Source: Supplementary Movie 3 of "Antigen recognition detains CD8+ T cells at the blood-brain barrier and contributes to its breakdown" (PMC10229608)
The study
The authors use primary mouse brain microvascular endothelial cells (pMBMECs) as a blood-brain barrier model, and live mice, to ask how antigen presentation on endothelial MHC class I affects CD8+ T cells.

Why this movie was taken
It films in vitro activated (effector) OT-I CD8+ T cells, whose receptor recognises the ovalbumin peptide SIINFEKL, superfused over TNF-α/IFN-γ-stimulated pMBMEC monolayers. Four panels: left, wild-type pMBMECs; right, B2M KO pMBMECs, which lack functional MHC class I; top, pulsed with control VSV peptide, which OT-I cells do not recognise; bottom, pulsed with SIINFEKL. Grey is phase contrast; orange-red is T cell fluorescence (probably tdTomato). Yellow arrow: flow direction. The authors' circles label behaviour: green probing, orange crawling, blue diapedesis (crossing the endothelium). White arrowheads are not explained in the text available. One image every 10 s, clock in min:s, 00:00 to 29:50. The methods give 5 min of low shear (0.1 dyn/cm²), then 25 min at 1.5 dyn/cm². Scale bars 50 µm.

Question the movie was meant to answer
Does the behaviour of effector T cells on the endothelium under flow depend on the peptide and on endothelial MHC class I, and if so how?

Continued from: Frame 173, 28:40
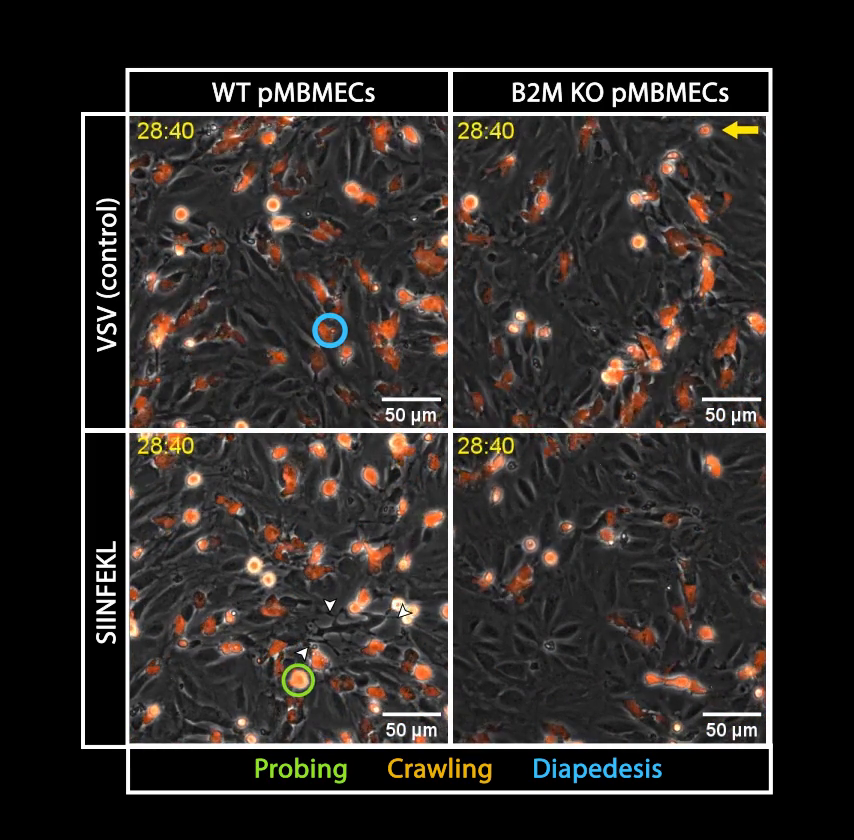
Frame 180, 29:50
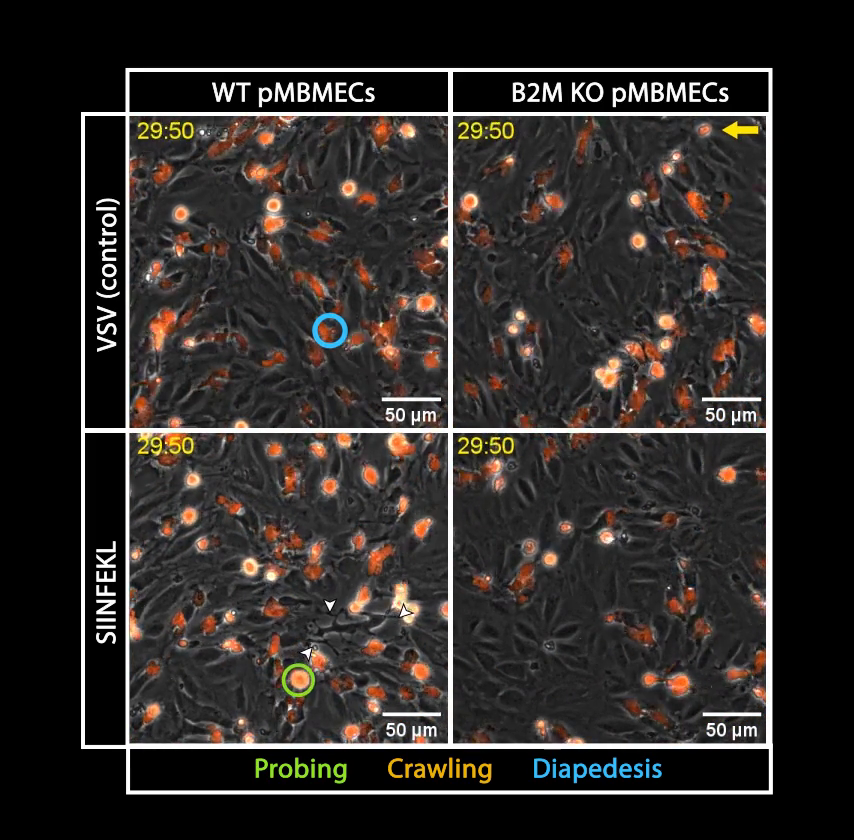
On endothelium lacking functional MHC class I, some T cells keep migrating and remodelling to the end. One B2M KO/SIINFEKL cell crawls about 14 µm, mainly upstream, in 70 s. In the chain there, the downstream lobe stays fixed and round while its partner and the dim newcomer merge into one larger rounded mass, so the neck between lobes thins but contact persists. On B2M KO/VSV, an elongated profile likewise resolves into two round, bright-rimmed bodies, so spreading and contact remain reversible.

The WT/VSV crossing cell, now dim and nearly capless, keeps its diapedesis label after 13 minutes, so full exit is unproven.

The WT/SIINFEKL prober still shifts only 1–2 µm, and the injured-looking endothelial profile persists without recovery. About 11 of 69 T cells there are now dim and rimless, as if beneath the endothelium, against 20–25 of 48–59 on the VSV monolayers and about 19 of 35 on B2M KO/SIINFEKL. Overall, presented SIINFEKL appears to curtail search and probably exit, likely through T cell receptor signalling, and is associated with endothelial injury. Arrest, probing and crossing can still occur without recognition; dimness is only indirect evidence of crossing, and killing lacks a death marker.

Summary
Inflamed brain endothelium captures effector T cells from flow, probably by LFA-1 and VLA-4 binding ICAM-1 and VCAM-1. By 01:30–02:10, OT-I cells arrest in all four chambers, often beside cells already attached. From about 02:00, still under low shear, cells that cannot recognise SIINFEKL crawl about 6–10 µm per minute (medians), some upstream, whereas WT/SIINFEKL cells move only about 2 µm. Most attachments survive the probable shear increase at 05:00.

Movement then slows without recognition: cells moving over 5 µm per minute fall from about two thirds to a quarter or less by the end, as many become dim and flat. On WT/SIINFEKL they stay near 5% after 05:30. Authors' labels mark diapedesis from 07:30 on B2M KO/VSV, 09:30 on WT/SIINFEKL, 16:40 on WT/VSV and by 17:20 on B2M KO/SIINFEKL, but unmarked WT/VSV cells already look partly beneath the endothelium by 06:30–08:00. On WT/SIINFEKL, one prober stays round and almost fixed to 29:50. Endothelium beside it turns ragged by 11:00, forms vesicles by 19:40, opens gaps by 22:00 and keeps a retracted, dark profile from 25:00.

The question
Yes: behaviour after arrest depends on peptide and endothelial MHC class I together. WT/SIINFEKL cells mostly stay put, while either control peptide or B2M loss permits long crawling. The contrast is measurable from about 02:10 and clear in dozens of cells by 04:00. A T cell receptor stop signal is the likely cause, though signalling is not imaged; in cerebral malaria, CD8+ T cells likewise arrest on the luminal side of brain vessels in a peptide–MHC class I-dependent way (PMC5131904). Antigen also probably reduces crossing: by 29:50 about 40–55% of T cells are dim and rimless in the three other chambers, against about 16% on WT/SIINFEKL. Dimness is indirect, B2M KO/SIINFEKL separates clearly only late, and this is one field per condition. Arrest, probing and diapedesis all occur without recognition. Crossing duration cannot be compared from so few circled cells.

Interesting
1. Endothelial injury develops locally on WT/SIINFEKL, beside stationary T cells. Between 17:40 and 25:00 about 37% of the T cell-free surface between the arrowheads changes, against 1–4% in patches elsewhere in that chamber and 10% or less in the others. The paper's Movie 4 shows similar retraction and gaps with the same peptide, and in its Movie 5 the SIINFEKL monolayer is disrupted by OT-I cells but looks intact with granzyme B-deficient ones. Confidence is high for injury, moderate for killing. Live caspase-3/7 and membrane-permeability dyes would test it in this movie's four conditions.

2. Diapedesis duration varies widely without recognition: two to three minutes for two B2M KO/SIINFEKL cells, over 13 for the WT/VSV cell. Local junctions or a transcellular route could set the pace. Confidence is moderate in the variation, low in the cause. VE-cadherin-GFP endothelium and many timed crossings would test it.

3. Arrested T cells seed reversible clusters. Newcomers lodge on them (03:20), then clusters disperse as cells crawl (06:40–11:00), so T cell contact may aid capture. Confidence is high for clustering, low for mechanism, since slowed local flow could suffice. ICAM-1-deficient T cells and inert beads would separate adhesion from flow.

